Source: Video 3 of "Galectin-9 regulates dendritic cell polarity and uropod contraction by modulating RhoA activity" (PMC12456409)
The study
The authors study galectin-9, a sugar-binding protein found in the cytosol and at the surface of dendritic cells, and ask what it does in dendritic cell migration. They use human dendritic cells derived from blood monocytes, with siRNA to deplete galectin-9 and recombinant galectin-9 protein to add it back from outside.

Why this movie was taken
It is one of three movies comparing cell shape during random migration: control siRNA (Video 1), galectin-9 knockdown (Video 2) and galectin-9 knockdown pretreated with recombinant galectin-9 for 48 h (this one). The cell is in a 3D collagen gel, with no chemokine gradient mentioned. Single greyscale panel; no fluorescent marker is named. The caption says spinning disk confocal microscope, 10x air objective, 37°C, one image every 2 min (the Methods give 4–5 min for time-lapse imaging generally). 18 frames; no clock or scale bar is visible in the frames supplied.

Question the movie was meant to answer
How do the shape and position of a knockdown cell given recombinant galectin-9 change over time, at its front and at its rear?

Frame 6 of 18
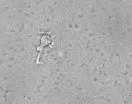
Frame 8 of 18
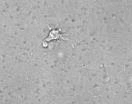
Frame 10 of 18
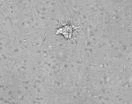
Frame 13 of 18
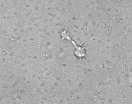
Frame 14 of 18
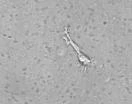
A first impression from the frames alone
The rear knob travels with the body at a near-constant spacing and, in the first episode, exists before the tail is released. Frames: a refractile swelling sits behind the body by frame 4. It stays about one body width from the body centre through frames 4-7, while the thin strand beyond it stays anchored. When that strand disappears between frames 7 and 8, the swelling moves little sideways and only its neck lengthens. In the second episode a swelling appears at a similar spacing in frame 15 and keeps it in frames 16-17. Inference: this weakens the notes' reading that the knob is mainly collapsed tail material. It looks more like a persistent, body-tethered rear compartment (uropod, organelle cluster or part of the nucleus behind a constriction) into which the distal strand retracts. The simpler alternative is that any rounded rear lobe touching the body would lie at about this distance.

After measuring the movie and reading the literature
Rear swelling follows the cell in one episode
In one of five tail episodes seen in three filmed dendritic cells, a small swelling behind the body moved forward with it for four frames before the thin tail let go, most likely the ordinary contracting rear of the cell, though nothing in the movie labels what it contains.

What the swelling contains cannot be tested here: the movie has no marker, one cell per condition and about 3.5 minutes between frames. The claim that survives rests on 1 of 5 tail episodes in 1 of 3 cells.

A dendritic cell crawling through collagen stretches out and must then pull its rear free. The first reader saw a bright swelling behind the body of a galectin-9-depleted cell given the protein back, and proposed a lasting compartment carried by the body rather than a heap left by tail collapse.

In the first episode the observation holds. In frames 4-7 the swelling lies 10.1-11.8 pixels from a hand-set body centre (7.8-11.1 with a rim fit). The body advances about 14.5 pixels and the swelling 12.4, while the far tip hardly moves. When the strand disappears between frames 7 and 8, the swelling moves about 2.4 pixels and the gap grows to 14.0. It is a discrete peak in 5 of 5 frames, robust to redrawing the axis.

The second episode is not a clean repeat. The swelling is discrete in 2 of 5 frames (15 and 16), while the tail shortens; frames 13 and 14 show weak, equivocal peaks, and frame 17 fails the test. The spacing falls from 12.5 to 7.0 pixels across frames 14-17. In frames 15-17 the body barely moves and two touching lobes must sit about this far apart, so constancy there says little.

The other movies give mixed evidence. Root swellings are discrete in 3 of 8 measured frames of the control cell and 2 of 10 of the knockdown cell, so the feature is neither absent there nor special to this cell. None is carried with the body for several frames before release. In the knockdown cell the swelling of frames 2-3 gives way to a nearly uniform tail by frames 4-5. These small counts speak against a permanent compartment and permit no statement about galectin-9.

The likeliest account, inferred rather than shown, is an ordinary uropod that rounds up for a few frames with an anchored strand beyond it. Dendritic cells in collagen are known to stretch and then contract a lysosome-containing uropod (PMC8184920). Collapse of tail material remains plausible for episode 2.

The source paper shows this same cell in Fig. 5A without separating knob from tail; Figs 2, 4, 6, S2 and S4 do not plot it. The Fig. 5A labels disagree with the captioned 2-minute interval. What is left is modest: in one episode, the swelling was not made by tail release.

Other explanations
1. Collapsed tail material gathering at the root (about 20% overall, more likely in episode 2).
FOR: the swelling becomes clear during shortening (frames 15-16); the strongest swellings of Video 1 in frames 6, 13, 14 and 15 lie out along the tail or at its tip, 17.5-28.5 px away.
AGAINST: in episode 1 it precedes release. About 21 px2 of strand (2 px2 in the same box in frame 8) goes between frames 7 and 8 while the knob gains about 2.7 px2. Weak: area is not volume, and knob area varies by 3-5 px2 anyway.

2. A persistent specialised compartment, organelle cluster or pinched nucleus (about 8%).
FOR: body-tethered motion in frames 4-7; a weak peak at a similar spacing in frames 13-14; the MTOC lies mainly behind the nucleus in dendritic cells (PMC7265309).
AGAINST: discrete in only 2 of 5 frames of episode 2 and 2 of 10 frames of Video 2; spacing in episode 2 falls from 12.5 to 7.0 px. No pinched rear nucleus is evident in the few stained cells shown (Fig. 6C, F).

3. Unrelated transient beads or focus effects, a different swelling each frame (about 7%).
FOR: changing contrast and shape; beaded tail in frame 13; similar single-frame swellings in 3 of 8 Video 1 frames; Video 2 is dark where Videos 1 and 3 are bright.
AGAINST: smooth progression and 5 of 5 detections in frames 4-8.

Geometry: touching lobes lie about 8-9 px apart, which explains the spacing in frames 15-17 and much of that in frames 4-5.

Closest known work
Nearest: PMC8184920 (opened, passages): dendritic cells in collagen stretch, then contract a uropod containing lysosomes; Lamtor1 loss gives elongated cells with impaired uropod retraction. Same: cell type, gel, stretch-then-contract cycle. Differs: mouse cells, CCL19 gradient, no body-to-knob spacing in the passages read. Left as new: only the frame-by-frame note, in one episode of one cell, that a rear swelling moves with the body before the distal strand goes.
PMC7265309 (opened, passages): MTOC mainly behind the nucleus in dendritic cells; microtubule loss triggers RhoA/Lfc-driven retraction. Differs: pillar mazes and agarose, no knob measured in the passages read.
PMC3619129 (opened, passages): T-cell uropod as a contracted tail needing ERM proteins and flotillins. Differs: T cells.
PMC9630475 (opened, passages): infected neutrophils with unretracted uropods and nuclear lobes trapped in the rear. Differs: cell type and cause.
PMC12307229 (opened, passages): leukocytes place the nucleus behind the centrosome in dense environments. Differs: no rear knob in the passages read.
PMC9950420 and PMC11900186 (abstracts only): swellings on retraction fibres. Differs: those form on fibres pulled out of the cell, not as a lobe beside the body.

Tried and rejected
Needed but impossible here: labelling the nucleus, centrosome and uropod proteins; faster imaging; many cells per condition.
Whole-cell segmentation failed in frames 6, 7, 8 and 11, so its distances were not used. The rim fit underestimates body radius (4-5 px), shifts the centre in frame 5 and makes the spacing less constant. The area-transfer test was inconclusive.
The random-line test shows only that peaks exceed background. The tail-texture test was added because of this; it weakened my earlier statements that the knob is absent in frame 14 and that the control cell lacks root swellings, and both are withdrawn. Its axes were still drawn by eye, and in Video 1 frames 7 and 16 and Video 2 frame 2 the peak is near the end of a short tail or limb.
Searches for uropod shape and tail pearling found no report of this spacing, but cover only open titles and abstracts.

